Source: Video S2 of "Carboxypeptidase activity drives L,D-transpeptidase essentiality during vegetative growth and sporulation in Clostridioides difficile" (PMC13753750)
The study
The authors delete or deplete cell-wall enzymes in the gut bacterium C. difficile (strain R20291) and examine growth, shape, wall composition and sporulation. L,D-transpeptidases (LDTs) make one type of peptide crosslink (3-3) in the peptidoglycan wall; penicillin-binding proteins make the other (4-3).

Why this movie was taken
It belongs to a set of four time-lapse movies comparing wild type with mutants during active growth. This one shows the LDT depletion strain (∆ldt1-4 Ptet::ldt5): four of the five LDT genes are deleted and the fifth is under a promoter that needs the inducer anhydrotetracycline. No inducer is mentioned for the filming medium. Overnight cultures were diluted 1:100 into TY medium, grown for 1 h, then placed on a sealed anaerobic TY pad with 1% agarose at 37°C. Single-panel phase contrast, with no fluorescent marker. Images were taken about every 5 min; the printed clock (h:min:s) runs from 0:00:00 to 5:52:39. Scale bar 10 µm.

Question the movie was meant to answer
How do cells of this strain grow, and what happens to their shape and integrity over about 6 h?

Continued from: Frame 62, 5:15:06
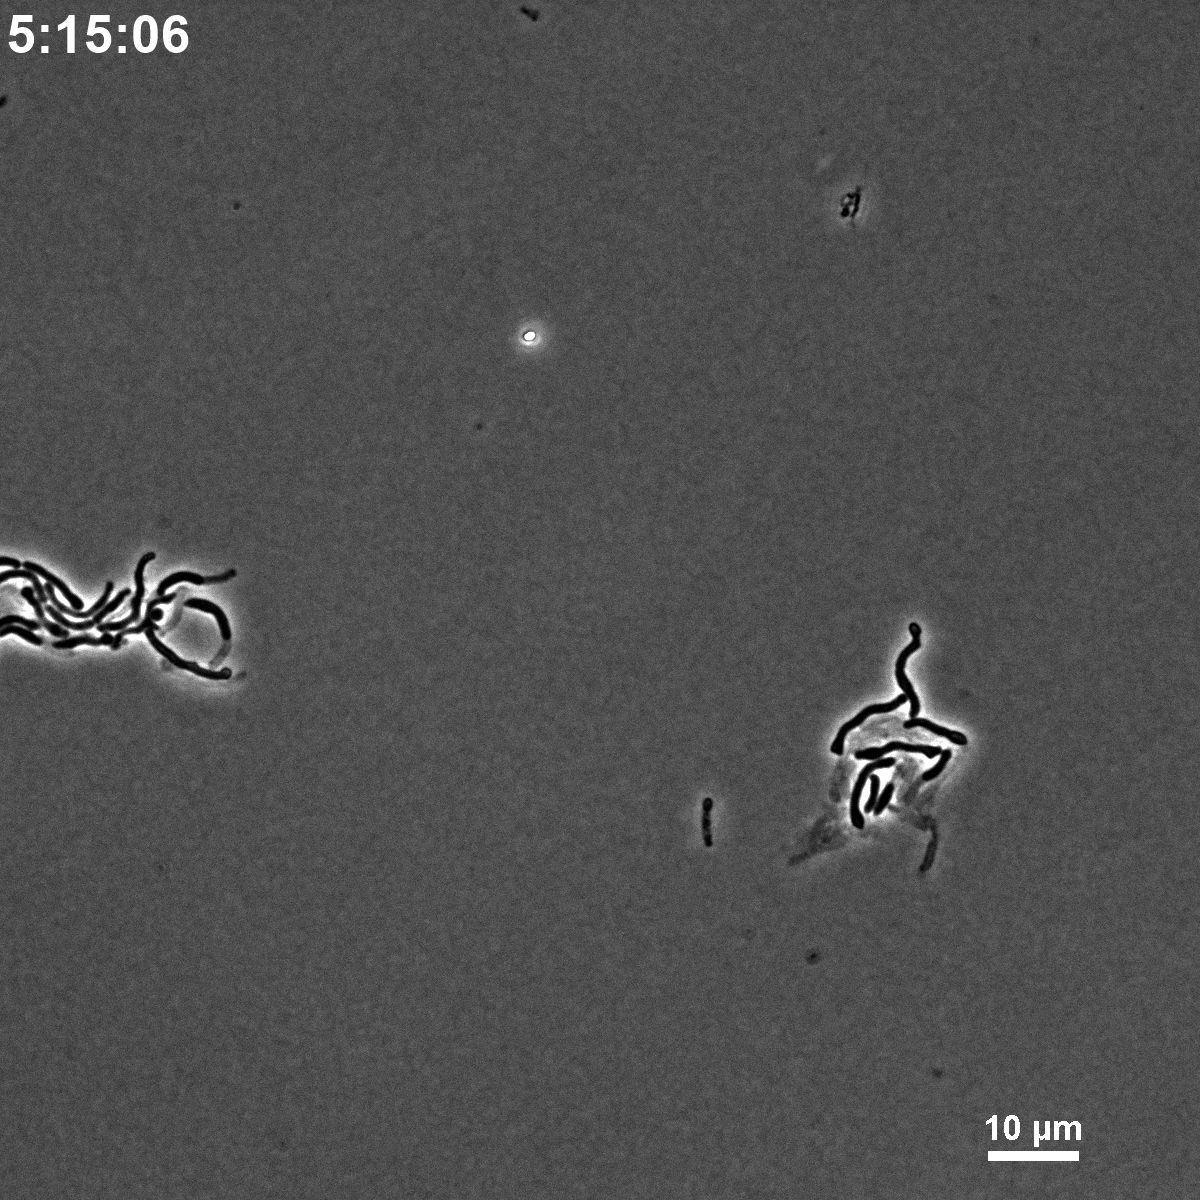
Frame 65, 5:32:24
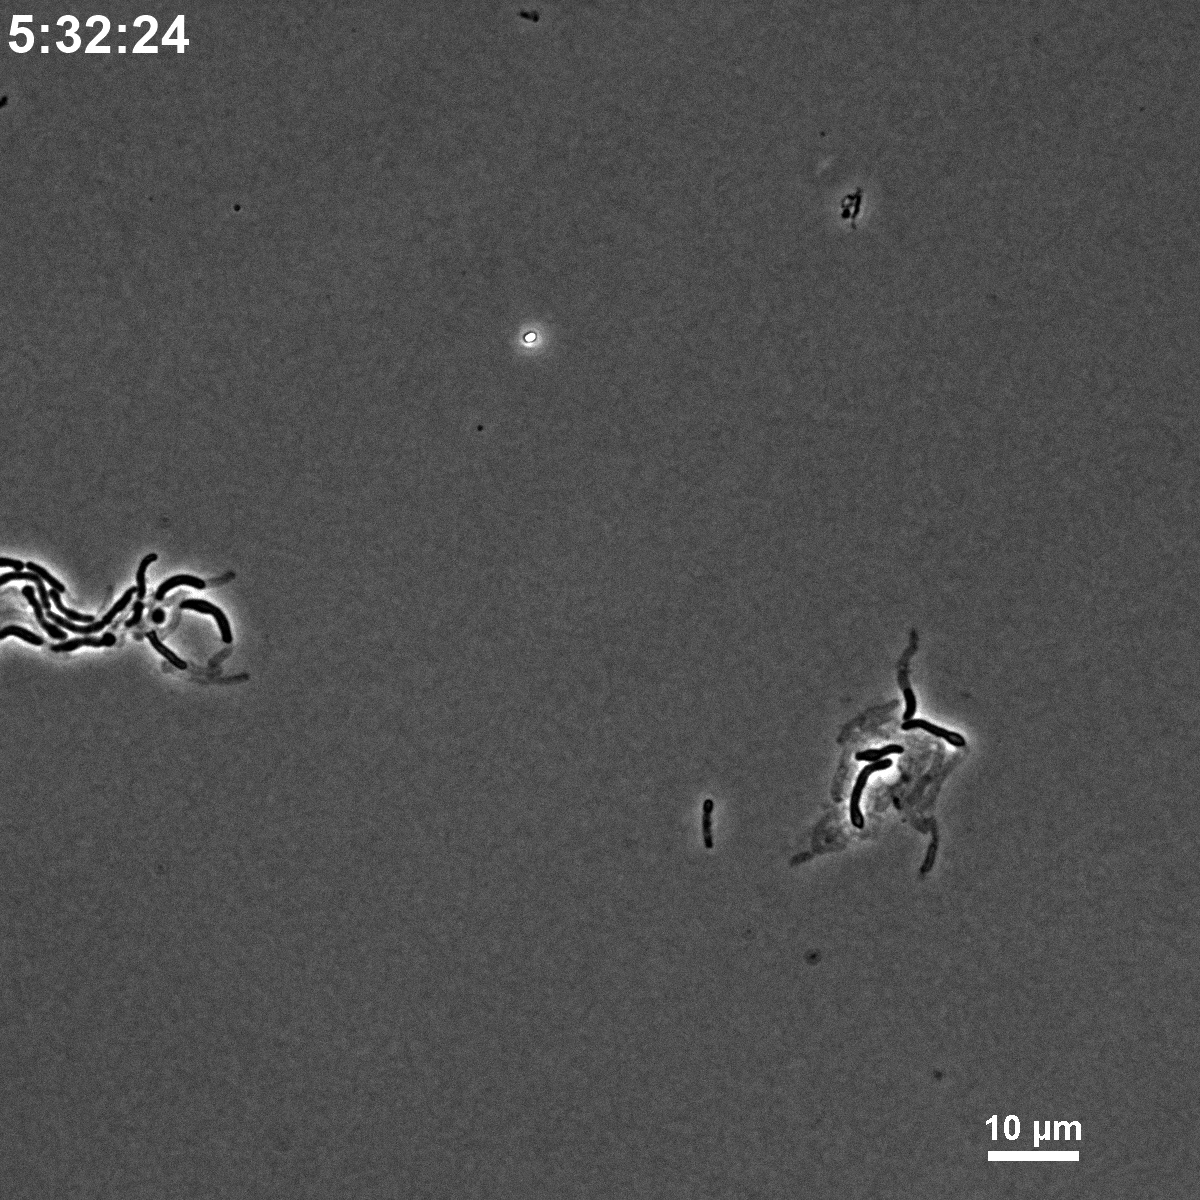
The lineages are now losing living cells segment by segment, with little growth to replace them. The arched family holds steady until 5:20. By 5:27 its left roof cell, the far part of the arc with the segment below it, and one short inner rod have all emptied. By 5:32 the other inner rod is gone too, and the outer 7 µm or so of the outward-pointing cell has paled. Its basal 3-4 µm stays dark beyond a sharp boundary, strong evidence that a finished septum had already divided it. The knobbed tip outlasted its first appearance by more than an hour, so a deformed pole may precede failure without setting its timing.

That ghost keeps much of its waviness without turgor, which favours bends built into the wall over buckling, though agarose adhesion could hold it.

In the cluster, the outer half of the ring's lower cell pales by 5:20 while its inner half survives, and a knobbed end of an upper outer cell is lost in the same interval. By 5:32 the cells forming the ring's inner side and the upper tip of an inner row cell have emptied as well. The round, dark body inside the ring keeps its contents while the cells around it die, so it is a separate, sealed compartment. Progressive undercrosslinking remains the likely cause, with spilled hydrolases possibly adding to it.

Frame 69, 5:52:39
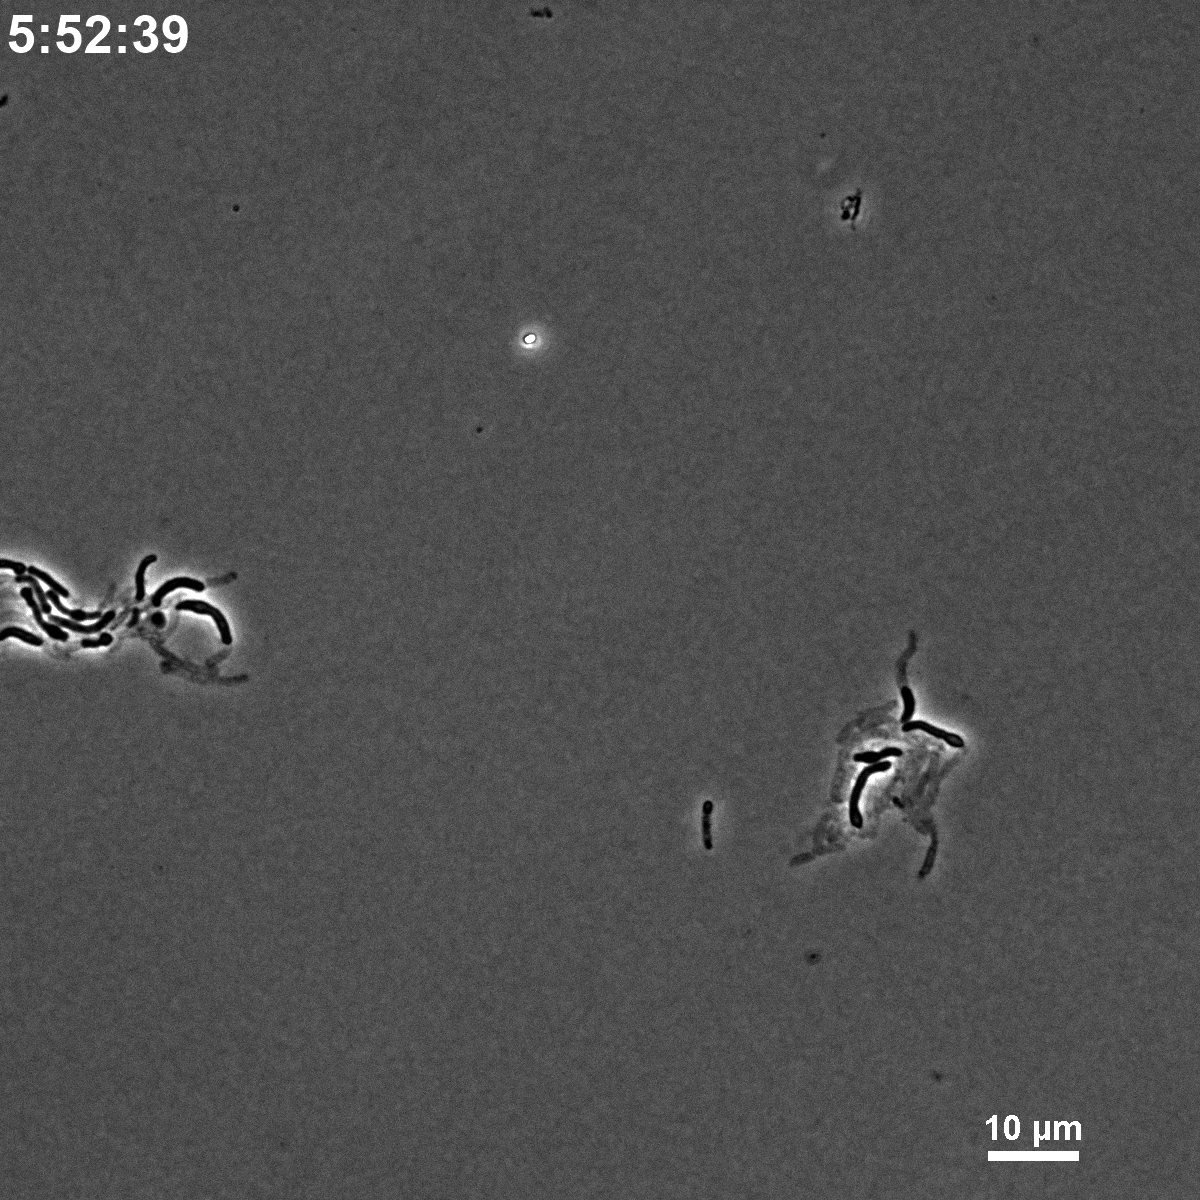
Walls keep failing one compartment at a time in the cluster, with no measurable elongation among survivors. The diagonal end of a long inner cell empties by 5:37, the remaining half of the ring's lower cell by 5:42, and most of a lower flank cell by 5:47, leaving a dark, knob-ended segment about 3 µm long. Part of an outer arc appears to pale by 5:52. The round body inside the ring stays dark and is now about 1.5-1.8 µm across, holding its contents without a rod shape. The arched family loses nothing further: its four dark segments, including the 3-4 µm base of the outward-pointing cell, keep their size.

The short upper rod, arrested throughout, still holds its contents. Lysis may therefore need active wall insertion and cutting; in other bacteria β-lactams likewise fail to kill non-growing cells [PMC6029783]. One cell is weak evidence, and a wild-type rod in the companion movie also sits arrested and dark for six hours.

Over six hours, this strain first grew and divided, then lost shape control, then lysed faster than it multiplied. Wild type filmed over the same time kept straight sides and kept multiplying, with no spreading lysis. The decline here therefore reflects the strain, and it fits 4-3 links failing to replace diluted 3-3 links.

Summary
*C. difficile* rods contain turgor with a peptidoglycan wall that must be cut and re-crosslinked as they grow. Without inducer, growth should dilute remaining Ldt5 and older 3-3-linked wall, leaving newer wall increasingly dependent on 4-3 links from penicillin-binding proteins. A few cells emptied early, including the isolated rod at 0:20-0:25 and a newborn daughter in the cluster at 0:46-0:51. The other growing lineages elongated from the start and divided, doubling about every 45-60 min until roughly 3:00. They became wavy or kinked by 2:24-3:06, when one daughter in the cluster bulged at a pole; that cell lysed by 3:16. Lysis recurred from 3:41, taking both knob-ended cells and cells with no visible swelling. The arched family's combined length rose from about 14 µm at 0:51 to 100 µm at 3:06, levelled near 140 µm by 4:00, and fell after 4:18. Compartments then failed one after another while survivors slowed and stopped, leaving about 40 µm in four sizeable dark segments among ghosts at 5:52; more cluster cells survived. Several generations of growth before widespread failure fit gradual dilution of a wall component, although the movie measures neither Ldt5 nor crosslinks.

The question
The movie answers this well when set beside its companions. Cells of this strain first grow and divide at a good rate (to about 3:06), then lose straightness, with local bulges, and finally lyse in large numbers (3:41 to 5:52). The frames at 1:37, 3:36, 4:55 and 5:52 show the sequence best. Width stays near 1 µm along most rods until the lysis phase, so the shape defect is mainly bending plus local swelling. In the companion wild-type movie, straight rods keep multiplying to six hours with no spreading lysis, so the decline belongs to the strain rather than to the time on a pad. In the ∆dacAC∆ldt movie, bent cells still build a dense colony. D,D-carboxypeptidases make the tetrapeptides that LDTs use from the pentapeptides that penicillin-binding proteins use [PMC11986978]. If *dacA* and *dacC* encode such enzymes, lysis here probably reflects a shortage of 4-3 substrate as well as loss of 3-3 links. Only two founding groups are followed, there is no induced control, and part of one group leaves the field.

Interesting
Lysis stops at sharp boundaries, as in the outward-pointing cell at 5:32, whose 3-4 µm base survives. Completed septa probably isolate compartments before sisters separate. The daughter that emptied at 0:46-0:51, just after its division cleft appeared at 0:41, supports this. I am fairly confident; a membrane dye and a fluorescent D-amino acid would show whether a septum lies at each boundary.

A round, dark body appears inside the cluster's ring at 5:00-5:05 and outlives the cells around it. It may be a protoplast extruded through a weak pole. Confidence is low; membrane and wall labels, with focal stacks, would tell.

Neighbouring kin often lyse within minutes of each other. They may inherit similar amounts of Ldt5 and old wall, or hydrolases from lysed cells may damage neighbours. Confidence is low with two families. Tagged Ldt5 and lineage tracking could test inheritance; mixing in marked wild-type cells could test spilled hydrolases.

The short upper rod barely grows yet stays dark for six hours. Arrest may protect cells by limiting wall cutting. One cell is weak evidence, a wild-type rod behaves the same way, and other cells lysed after elongation had stalled. Slowing growth during depletion, then counting lysis and regrowth after adding inducer, would test this.

